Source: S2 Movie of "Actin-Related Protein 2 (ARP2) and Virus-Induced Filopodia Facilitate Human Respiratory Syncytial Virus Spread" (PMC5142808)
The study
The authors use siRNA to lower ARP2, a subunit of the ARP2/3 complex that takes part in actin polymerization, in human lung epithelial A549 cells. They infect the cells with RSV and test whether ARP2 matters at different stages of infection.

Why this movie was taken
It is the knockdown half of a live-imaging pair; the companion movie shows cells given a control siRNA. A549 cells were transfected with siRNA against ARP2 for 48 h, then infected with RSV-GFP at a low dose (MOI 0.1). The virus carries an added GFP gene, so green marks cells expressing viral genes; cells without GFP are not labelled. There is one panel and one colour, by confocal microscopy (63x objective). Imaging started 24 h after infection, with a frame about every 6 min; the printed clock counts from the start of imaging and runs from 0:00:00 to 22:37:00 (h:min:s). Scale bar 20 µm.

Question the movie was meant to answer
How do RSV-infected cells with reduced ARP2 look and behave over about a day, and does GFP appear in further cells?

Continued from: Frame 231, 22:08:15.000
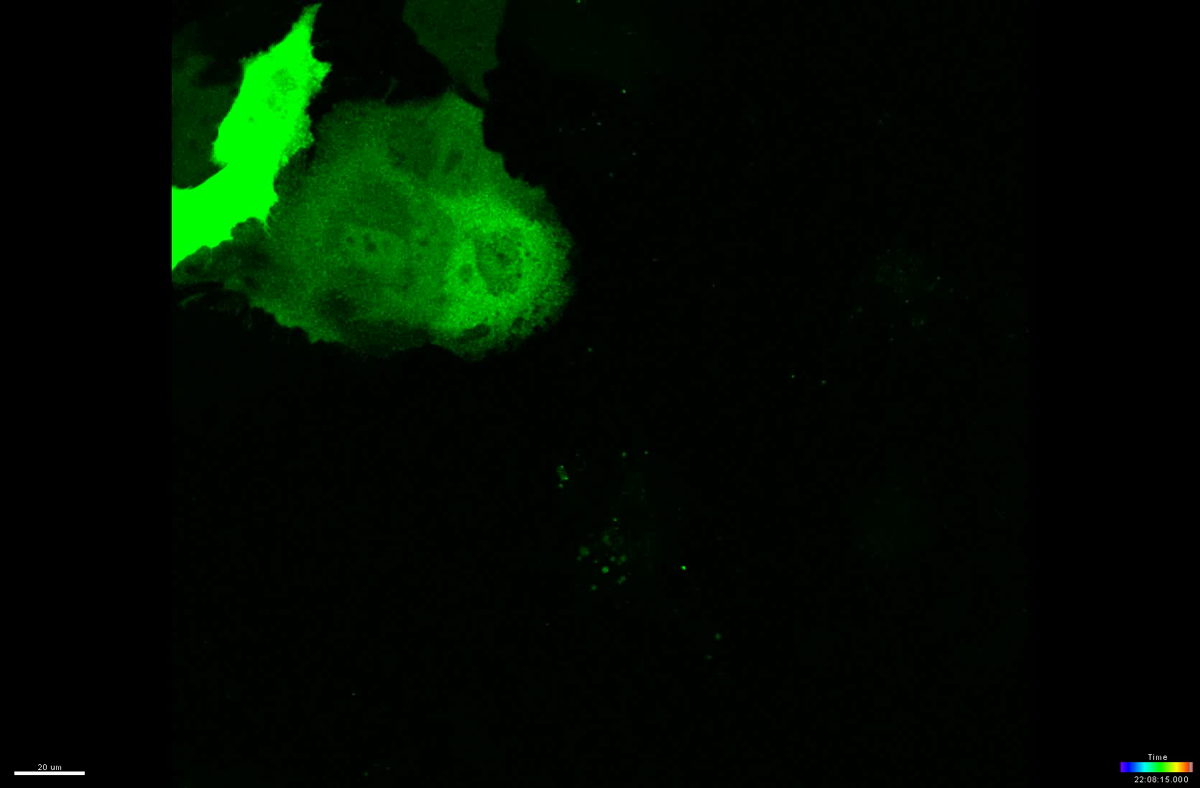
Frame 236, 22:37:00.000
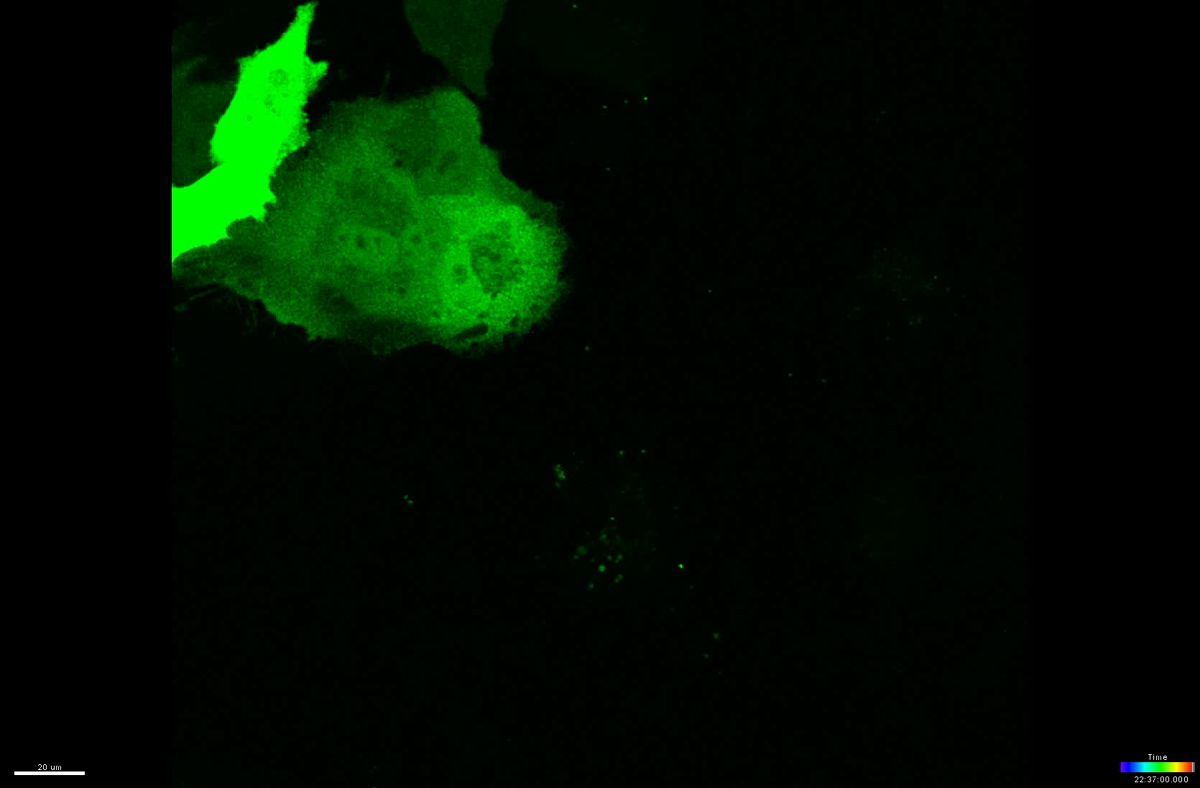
The intermediate infected cell has probably not fused openly with the merged mass. Its inner border sharpens again by about 22:19, stays a clear step in GFP until 22:31, and softens only partly at the end, while the cell stays brighter than its neighbour. Soluble GFP should even out within minutes through an open bridge; overlapping thin margins or small focus shifts explain a border that blurs and returns. A very narrow or transient pore remains possible. The pale nuclei within the dimmer mass still favour earlier fusion there.

The cells otherwise hold position, with fine fibres at the mass's lower margin and the upper-edge cell still pointing to it. No further cell clearly gains GFP, and fixed puncta mark two of the ruptured cells.

Over the day, new GFP appeared mostly close to infected cells, fitting local spread, while three cells contracted and ruptured. Whether ARP2 loss slowed spread or altered protrusions needs the control movie.

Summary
RSV replicates in the cytoplasm of these ARP2-siRNA A549 cells, so GFP reports viral gene expression. About six cells already express it at 0:00. They reshape their edges vigorously, making spikes, lobes and thin margins, but most travel little; the right-hand cell crawls about 20 µm in its first five hours. Adhesions and actomyosin tension probably dominate, with residual ARP2/3 or other nucleators such as formins building protrusions.

Three infected cells contract onto anchored fibres and then lose their GFP within minutes, probably by membrane rupture: the elongated cell at 4:36–4:47, the right-hand cell at 9:23–9:35, and a dimmer cell at 20:13–20:30. Attached puncta mark the first two sites.

GFP appears in further cells: the large dim cell (a trace from about 8:00, clearer by 9:29), one beside the brightest pair (from about 11:15), and, from faint traces at about 14:30–15:30, one at the upper edge and one beside the upper bright cell. At 15:14–15:25, weak GFP spreads through a broad area between cells. By 22:37 a shared mass with several pale nuclei suggests fusion, while the intermediate cell remains brighter.

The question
The movie answers this partly. Infected cells with ARP2 targeted stay mostly in place, keep forming short protrusions (0:00, 7:40, 16:17), and sometimes contract and die. GFP does appear in about four further cells (9:29, 12:21, 14:34, 16:17–22:37), mostly near infected ones, so infection probably still progresses locally. However, GFP lags virus entry, so some of these cells may have been infected before imaging, and the route is not visible. Fusion or bridges can also spread GFP without new infection: the large cell stopped brightening soon after its neighbour ruptured. In the companion control-siRNA movie, infected cells bear longer protrusions and move more (GFP areas one hour apart overlap by about 0.55, against 0.83 here), fitting a role for ARP2 in motility. With one field each, few cells and no measure of knockdown, this cannot prove that ARP2 loss slows spread or reduces protrusions.

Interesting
1. Contraction precedes GFP loss in three infected cells, twice after a collapse within six minutes (8:37–8:43, 18:18–18:24). This could be a lytic death linked to a contractility surge. The sequence is clear, the mechanism uncertain. A control-siRNA cell also collapses within one interval and loses its GFP about an hour later, so ARP2 loss is not required. Image a membrane-impermeant dye with calcium or RhoA sensors, add myosin, necroptosis or pyroptosis inhibitors, and include uninfected and low-light controls.

2. Weak GFP abruptly fills a neighbouring area at 15:14–15:25 with its total nearly unchanged, and pale nuclei later share one mass. RSV fusion protein may be building a syncytium that excludes the brighter cells. I am moderately confident, because overlap and spreading remain possible. Label membranes and nuclei, photobleach one part to test GFP exchange, and add a fusion inhibitor.

3. A large, granular, GFP-poor body lies against the nucleus of the right-hand cell (7:40–8:43), indenting it, with similar areas in the intermediate cell and the large dim cell (19:15). It may be crowded organelles: in A549 cells RSV gathers mitochondria beside the nucleus (PMC6598784). A viral inclusion or swollen vacuoles are alternatives. Confidence in its identity is low. Label mitochondria, Golgi, DNA and RSV N and P proteins in living cells.

